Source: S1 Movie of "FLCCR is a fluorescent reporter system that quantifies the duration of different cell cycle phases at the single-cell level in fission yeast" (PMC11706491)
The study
The authors build a fission yeast (Schizosaccharomyces pombe) strain carrying four fluorescent markers, called FLCCR, and film unsynchronised single cells to follow the cell cycle in different genetic backgrounds and growth conditions.

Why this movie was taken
It is the basic recording of the reporter in an otherwise wild-type background, growing in minimal medium (EMM) at 30°C with no treatment. Magenta shows two markers: mCherry-Pcn1 in the nucleus, used to follow DNA synthesis through its pattern (punctate in S phase), and mCherry-RitC at the cell membrane. Cyan is Sid2-GFP, which labels the spindle pole body and the cell division site. Green is SynCut3-mTagBFP2, a marker that is nuclear in mitosis and cytoplasmic in S and G2. Single panel; each frame is an Airyscan confocal maximum projection of a 3 µm stack (0.75 µm steps), one every 3 min for 10 h. The clock is in hours and minutes; scale bar 10 µm.

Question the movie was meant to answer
How does each marker's position and intensity change in individual cells as they grow and divide, and how are these changes timed relative to one another?

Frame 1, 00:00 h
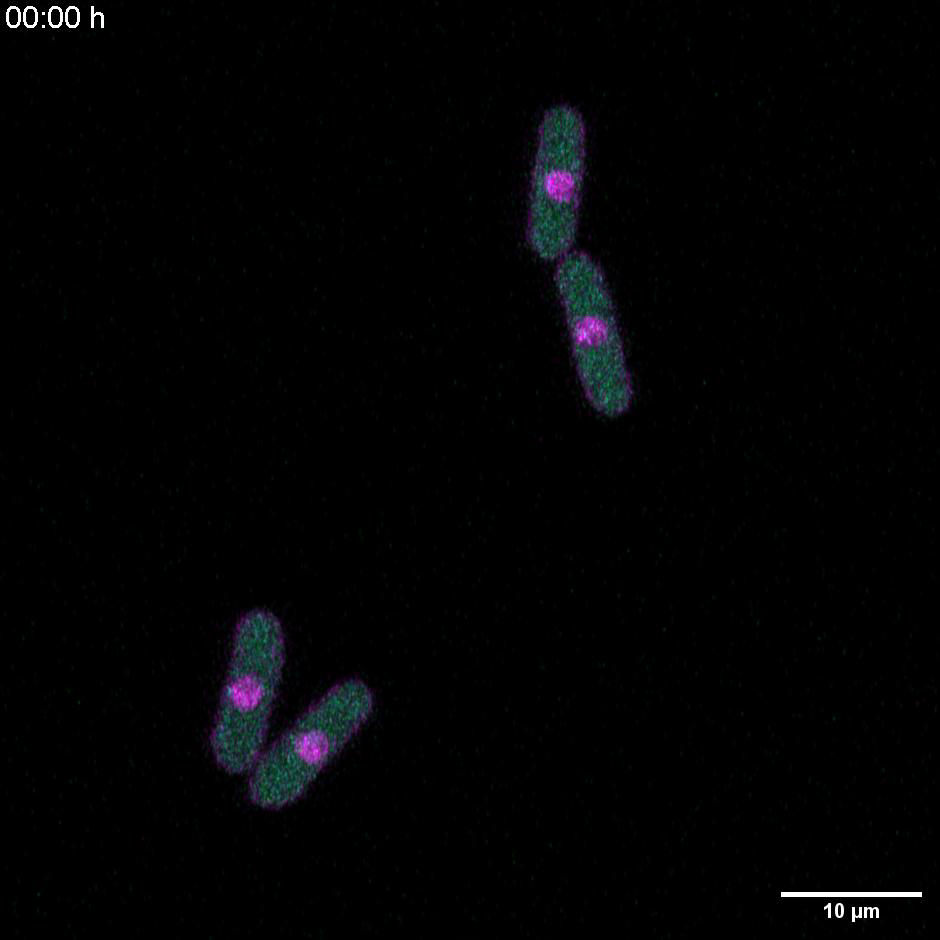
These are four fission yeast cells, rods that grow by tip extension at near-constant width and divide at the middle once long enough. As length rises through G2, Cdk1–cyclin B activity is normally released from Wee1 inhibition and drives mitosis. The septation network, including the kinase Sid2, then triggers ring constriction and septum building. G1 is short in well-fed cells, so the daughter nuclei usually replicate their DNA around septation, before the cells part. The reporter strain reads these steps together: Pcn1 (PCNA, the polymerase clamp) gathers at replication sites, Sid2 marks the spindle poles and then the division site, SynCut3 enters the nucleus when mitotic Cdk1 is active, and RitC outlines the membrane. Filming untreated cells asks in what order and at what intervals these changes occur.

All four cells are now in interphase, most likely G2. Each has one central nucleus filled with Pcn1, SynCut3 is spread through the cytoplasm, and no septum or Sid2 band crosses any cell. Their lengths of about 11–12 µm fall between typical birth and division sizes, which also favours G2. Pcn1 is somewhat uneven in the lower cell of the end-to-end pair, but one frame cannot separate replication foci from noise or nucleolar exclusion. Each touching pair is probably sisters from a recent division, so their next mitoses may fall close together.

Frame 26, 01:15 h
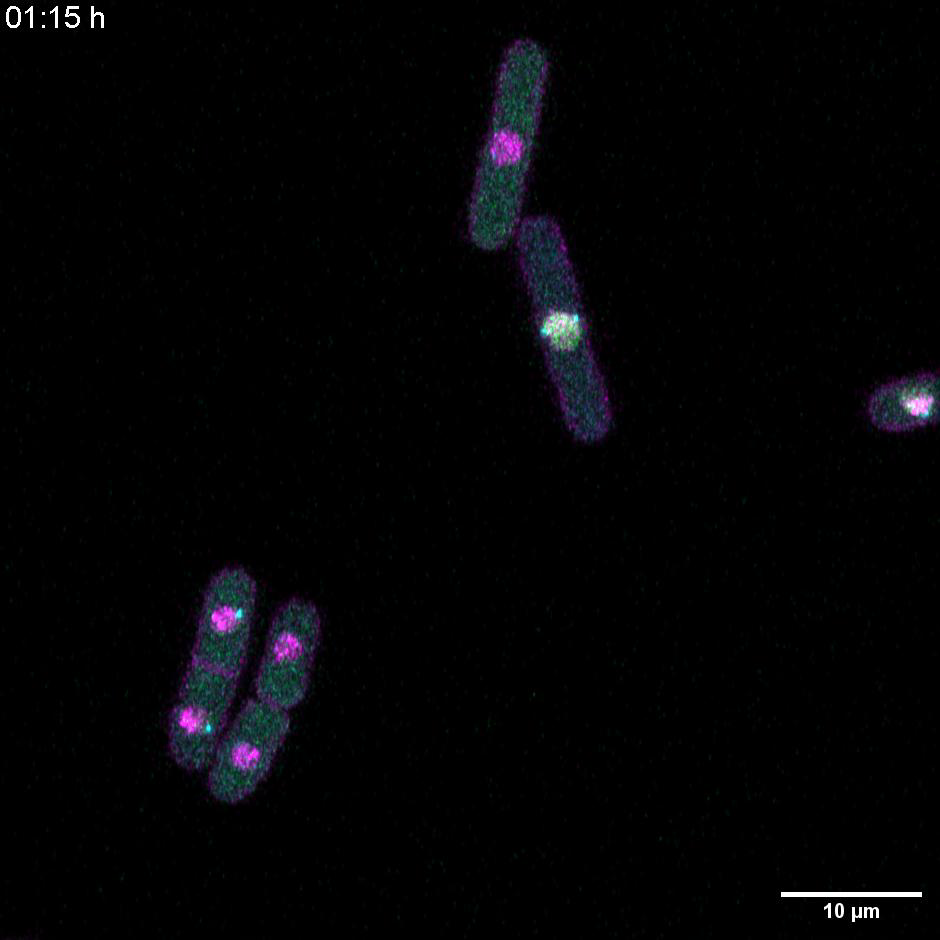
The lower pair has passed from G2 through mitosis and cytokinesis, the right cell leading its neighbour by only about 6–9 minutes at each step. By 00:30 its SynCut3 is clearly nuclear, reporting active mitotic Cdk1, and by 00:36 Sid2 marks two spindle poles. Its nucleus is a dumbbell at 00:39; by 00:45 the sister nuclei are far apart and Sid2 appears at the division site, crossing it strongly by 00:51, consistent with septation signalling driving ring constriction and septum building. SynCut3 is already returning to the cytoplasm, as expected when cyclin B is destroyed. By 01:03 a RitC-marked membrane has replaced the Sid2 band, and now the daughters are parting. The neighbour repeats this order and now has its partition. Pcn1 is bright and clumped in the daughter nuclei from septation onward, so S phase probably starts before the daughters separate, although nuclear compaction could contribute.

In the upper pair, the lower cell has just entered mitosis at about 16 µm; its 15 µm partner remains in G2. The first lower cell entered at about 13 µm, so length alone does not set the moment of entry here.

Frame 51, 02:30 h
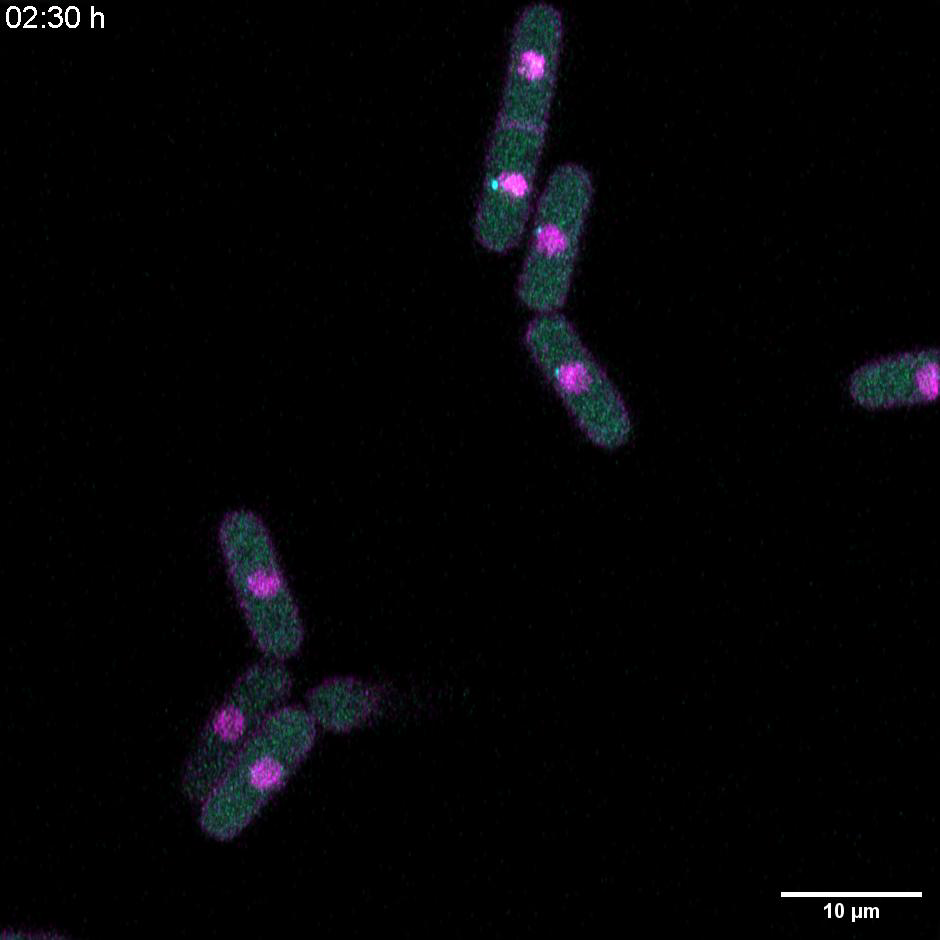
The upper pair now divides in turn, about 42 minutes apart at mitotic entry, so the earlier expectation of nearly simultaneous mitoses holds poorly here. Its upper cell reaches about 17 µm before SynCut3 turns nuclear (01:51–01:54). At 02:06 its nuclei have separated but still hold SynCut3, with no Sid2 band; Sid2 is first visible at the middle at 02:09. By 02:18 SynCut3 has largely left and Sid2 spans the middle; by 02:30 a RitC-marked membrane has replaced it. This order fits the septation network acting at the division site as mitotic Cdk1 activity falls. Its lower partner had a Sid2 band with SynCut3 still partly nuclear, so the two steps overlap.

Pcn1 is again bright and compact at septation. In the lower daughters in focus it becomes more even, probably as S phase ends and G2 begins, while the uppermost grows from roughly 7–8 to 11 µm. Sisters swing apart as the septum is presumably digested; one tilts out of the imaged volume, so its missing nucleus is not a loss.

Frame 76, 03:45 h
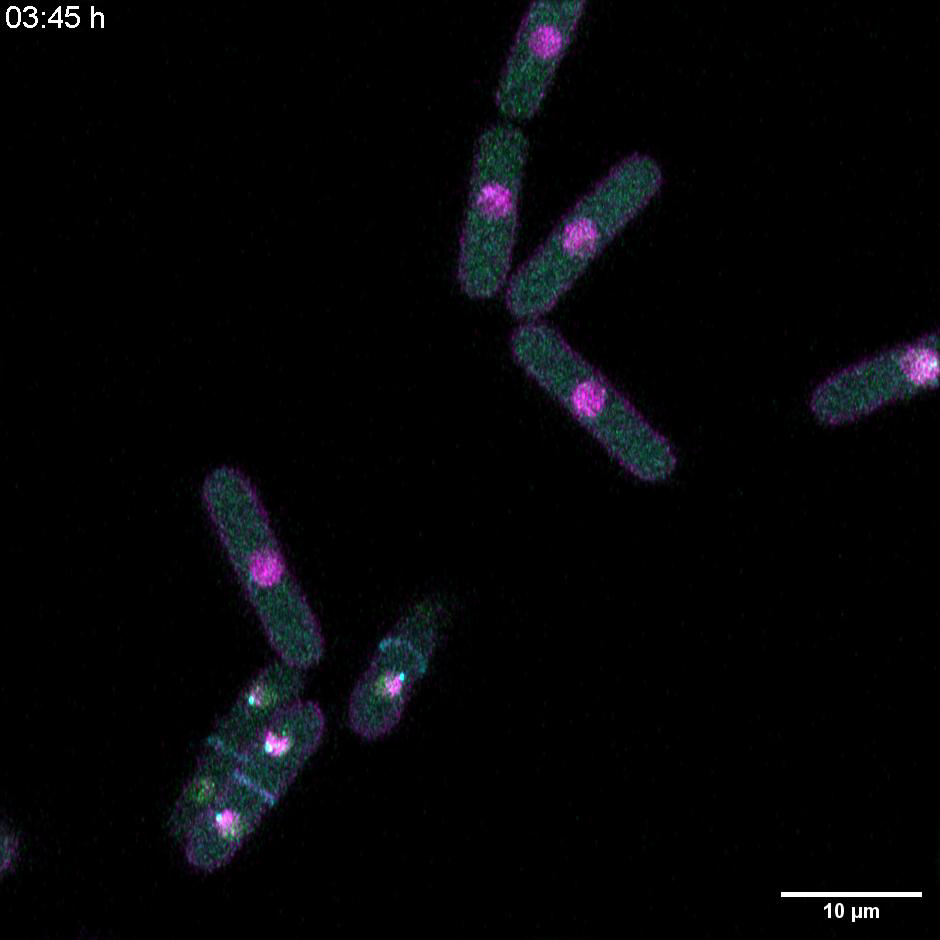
Three of the four lower daughters reach their next mitosis, about 2 h 50 min after the previous round. The best-focused has nuclear SynCut3 by 03:18–03:21, when Cdk1 is active. At 03:33 its separated nuclei still hold SynCut3; Sid2 is at the middle from about 03:36, and by 03:45 most SynCut3 has left. Its neighbour and the tilted daughter also show Sid2 at the division site. The tilt reveals a curved Sid2 arc, as expected of a ring around the cell, and the nucleus now in view confirms it was only out of focus. The fourth daughter remains in G2 at about 15 µm, longer than the roughly 14 µm dividing cell and although its own sister, the neighbour, is dividing, again showing variable timing and size at entry.

Pcn1 is already bright and confined to part of each well-focused new nucleus before any membrane partition is visible, so the change begins early; compaction or clamp loading could explain it.

The upper sisters bend apart at 02:39 and are pinched apart by about 02:45. One has clumped Pcn1 at 02:42, then a rounder, more even nucleus, consistent with S phase giving way to G2. The older pair there grows from about 10.5 to 14 µm without entering mitosis.

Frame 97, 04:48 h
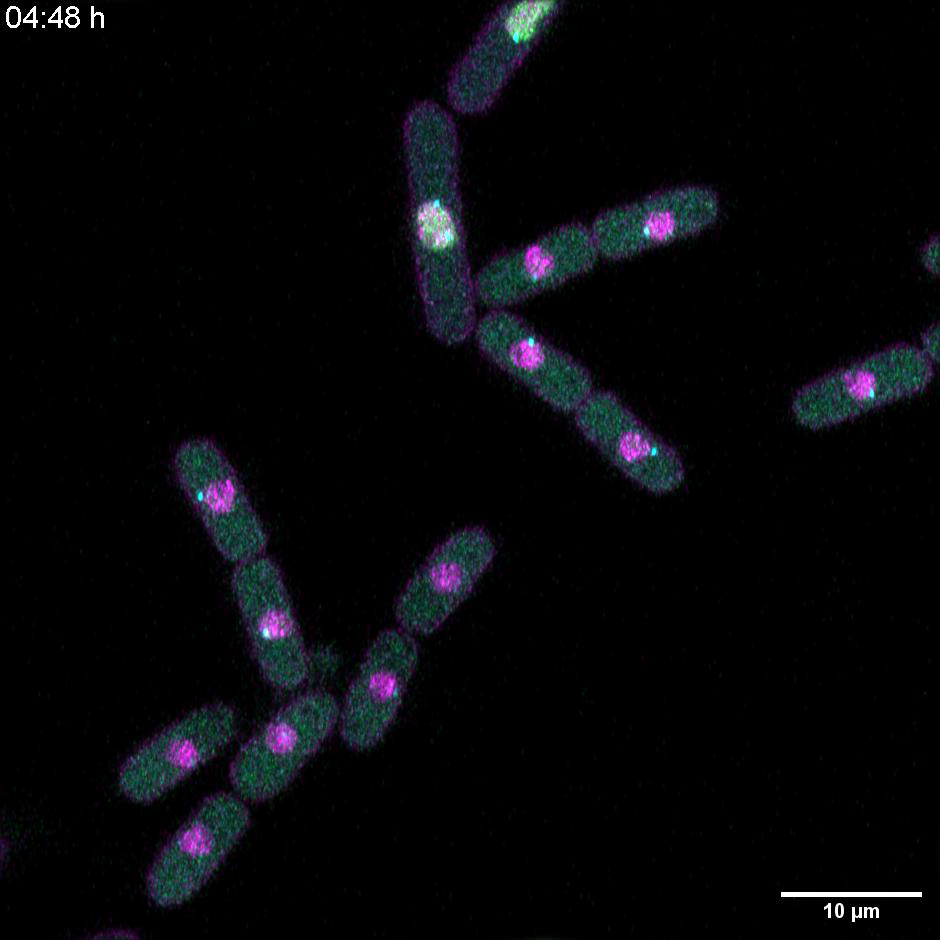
Three cells that were in G2 go through mitosis and divide, and the younger upper sisters then enter mitosis almost together. The lag between the two upper families, about 40 minutes, matches that between their mothers, and their cycles last about 2 h 48 min. Upper sisters therefore stay nearly in phase, probably because they keep their mother's timing. The third cell, the slow lower daughter, does not: it enters roughly half an hour after its own sister, about 3 h 20 min after its mother, so inherited timing is loose.

In all three, SynCut3 is strongly nuclear by 04:06, reporting active Cdk1. By 04:18 Sid2 crosses the middle while some SynCut3 remains in the separated nuclei. By 04:27 most has left and Pcn1 is bright and clumped; by 04:36 a RitC-marked membrane replaces the Sid2 band. Pcn1 is still patchy as the daughters part at 04:48, consistent with S phase spanning septation.

These newborns keep a bright Sid2 spot at the spindle pole body after Sid2 leaves the division site. The spots are weak or absent in the earlier-born lower daughters, probably because septation signalling has shut down there.

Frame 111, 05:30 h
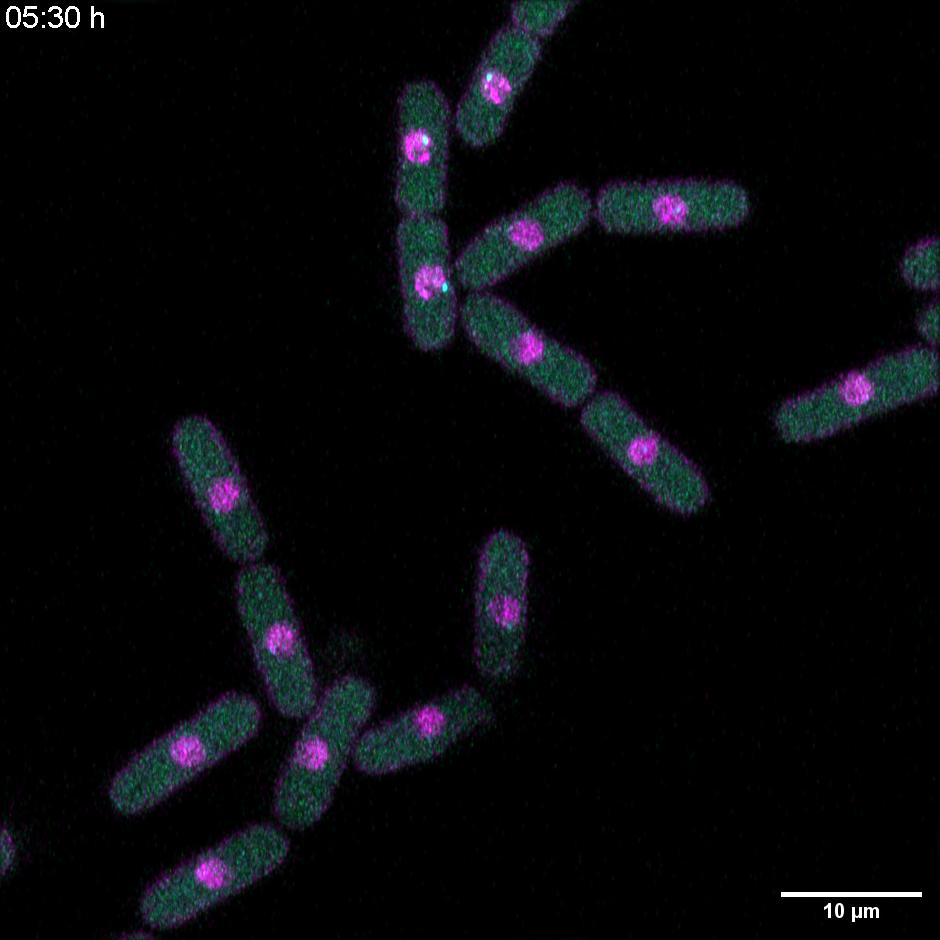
The younger upper sisters complete mitosis and divide nearly in step, so the field holds only interphase and newborn cells. At 04:54 the better-framed sister is in anaphase: its nucleus stretches into a dumbbell with Sid2-marked poles at the ends. SynCut3 stays confined within that shape, as expected in fission yeast, whose nuclear envelope remains around the spindle. By 05:03 the nuclei are apart and Sid2 crosses the middle of both sisters while some SynCut3 remains nuclear, repeating the overlap seen before. By 05:15 a RitC-marked membrane has replaced the band, and by 05:30 the daughters are parting, with patchy Pcn1 that fits ongoing S phase.

The cells born around 04:48 lose most of their Sid2 pole spots, supporting the idea that septation signalling shuts down after division. The spots fade gradually, by about 05:09–05:15 in the upper daughters and later in the lower pair. Their nuclei become rounder and more even in Pcn1 as the cells lengthen from roughly 9 to 11 µm, consistent with S phase giving way to G2.

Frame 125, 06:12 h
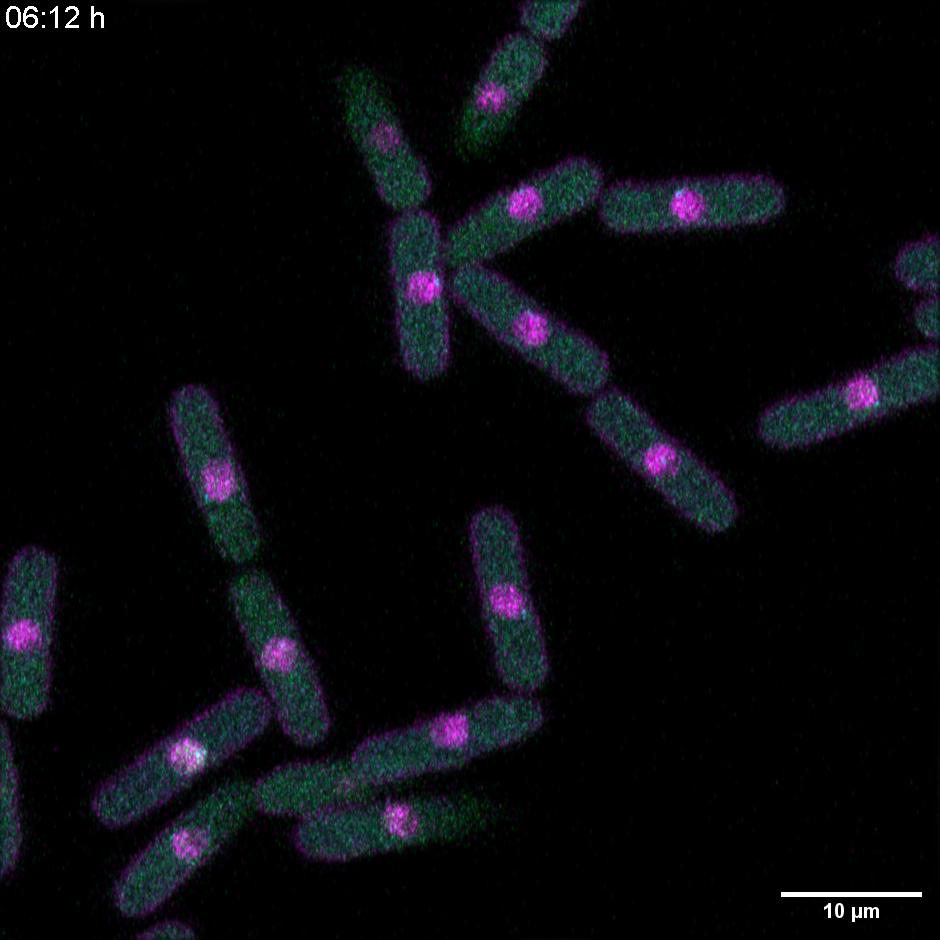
Most of the population is in G2, growing while mitotic Cdk1 stays restrained, but the next round of mitosis begins in two cells. A cell at the right edge goes first: its cytoplasm has lost SynCut3 by 05:45, a Sid2 pole comes into view at 05:54, and its nucleus holds SynCut3 at 06:00 before it moves out of the field. A lower cell follows. At about 15 µm, it turns its nucleus SynCut3-positive between 06:06 and 06:12, while its cytoplasm loses signal relative to its neighbours. That points to import of the existing reporter as Cdk1 activates, since new synthesis would not drain the cytoplasm. No elongated nucleus or Sid2 band is visible in it, so it is probably in early mitosis. Its lower neighbours still have cytoplasmic SynCut3.

The newborns of the younger upper sisters keep Sid2 at their poles for a while after parting. The spots weaken unevenly and are mostly gone by 05:57–06:06. Their Pcn1 clumps give way to rounder, more even nuclei, and the best-framed one grows from about 9.5 to 12 µm, consistent with S phase ending and G2 beginning. Faint nuclei in cells shifting or tilting out of the imaged volume do not show lost Pcn1.

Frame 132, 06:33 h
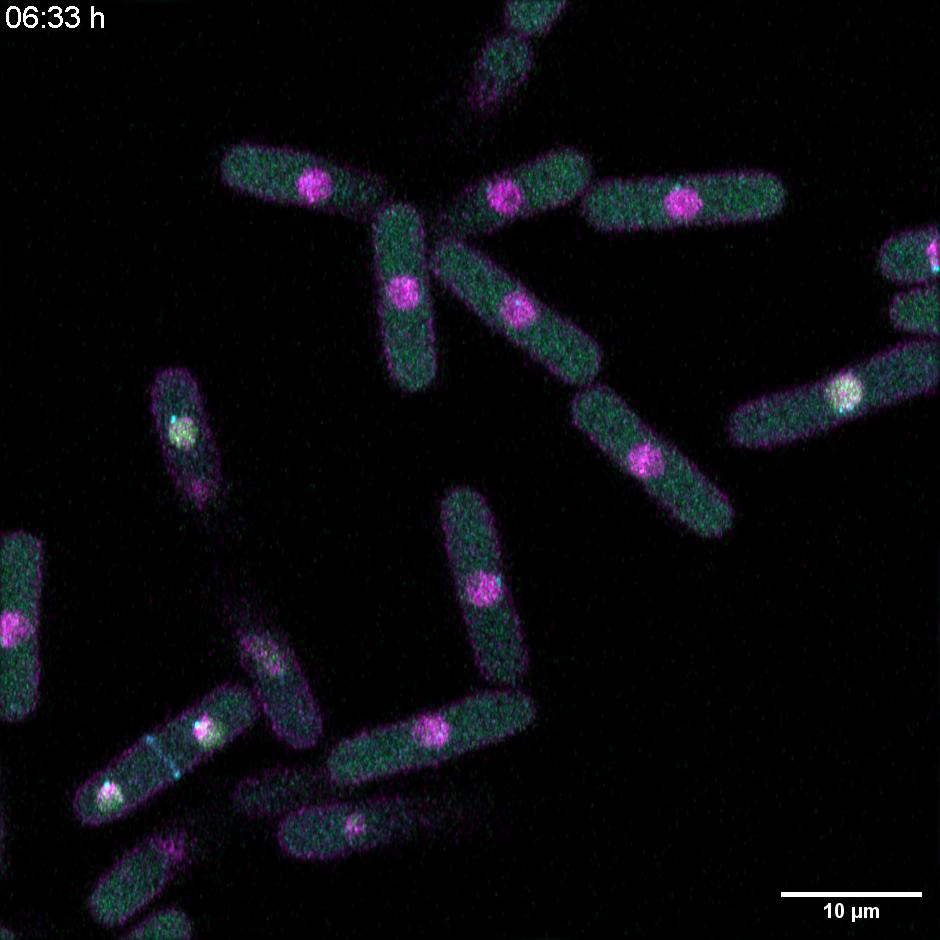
The lower family enters its next mitosis as a near-synchronous group, and its leading cell moves from early mitosis to septation signalling. The leader's nucleus is still round at 06:18, about ten minutes after SynCut3 entered. It is splitting by 06:24, and the two nuclei lie near opposite ends by 06:27. They separate by roughly 4 µm more in those last 3 minutes, as expected of anaphase spindle elongation. Sid2 appears faintly at the middle by 06:30 and clearly by 06:33, while SynCut3 is still partly nuclear, repeating the overlap. Pcn1 is brightest in only part of each new nucleus, beside the Sid2 pole, before any membrane partition is visible.

Its two upper neighbours turn SynCut3-positive by 06:24, and one shows paired Sid2 spots. That cell's nucleus now sits nearer the tip, probably in anaphase with its sister nucleus outside the imaged volume. The cell at the right edge enters mitosis by 06:33. The central upper cells stay in G2, consistent with families keeping their inherited offset.

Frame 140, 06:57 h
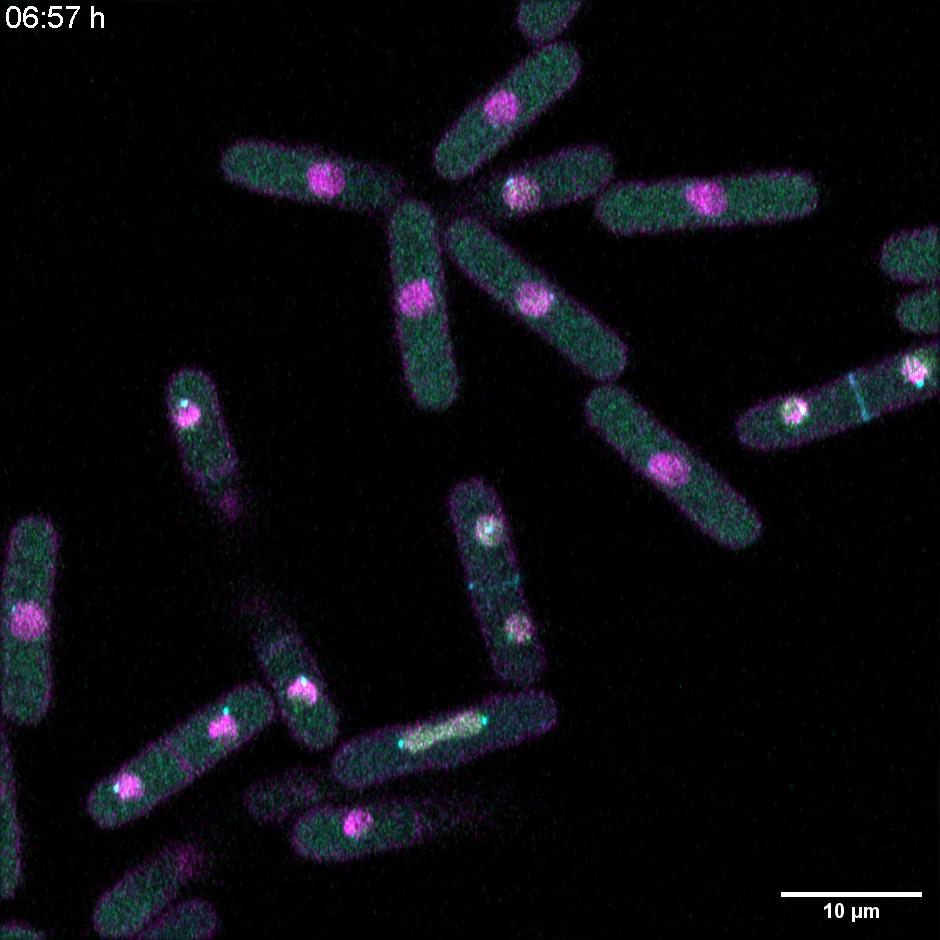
The mitotic wave moves through the lower family and starts to reach the upper cells. The leader exits mitosis: its Sid2 band is gone about 20 minutes after appearing, and a RitC-marked partition now lies between nuclei with clumped Pcn1 and bright Sid2 poles. Its tilted neighbours form Sid2 bands by 06:42–06:45, and sister nuclei come into view beyond them, supporting the earlier anaphase guess.

The two central lower cells enter about 9 minutes apart. The first becomes SynCut3-positive from 06:36, elongates its nucleus at 06:48 and separates it by 06:54. Its Sid2 ring appears only at 06:57, with SynCut3 still partly nuclear. Its partner is in anaphase: a SynCut3-filled dumbbell lies between Sid2 poles about 6 µm apart, some 2 µm longer than 3 minutes before, consistent with spindle elongation inside an intact envelope. The right-edge cell follows the same order.

SynCut3 begins entering two central upper nuclei by 06:54–06:57, probably as Cdk1 activates there, roughly 45 minutes after the leader. Others remain in G2.

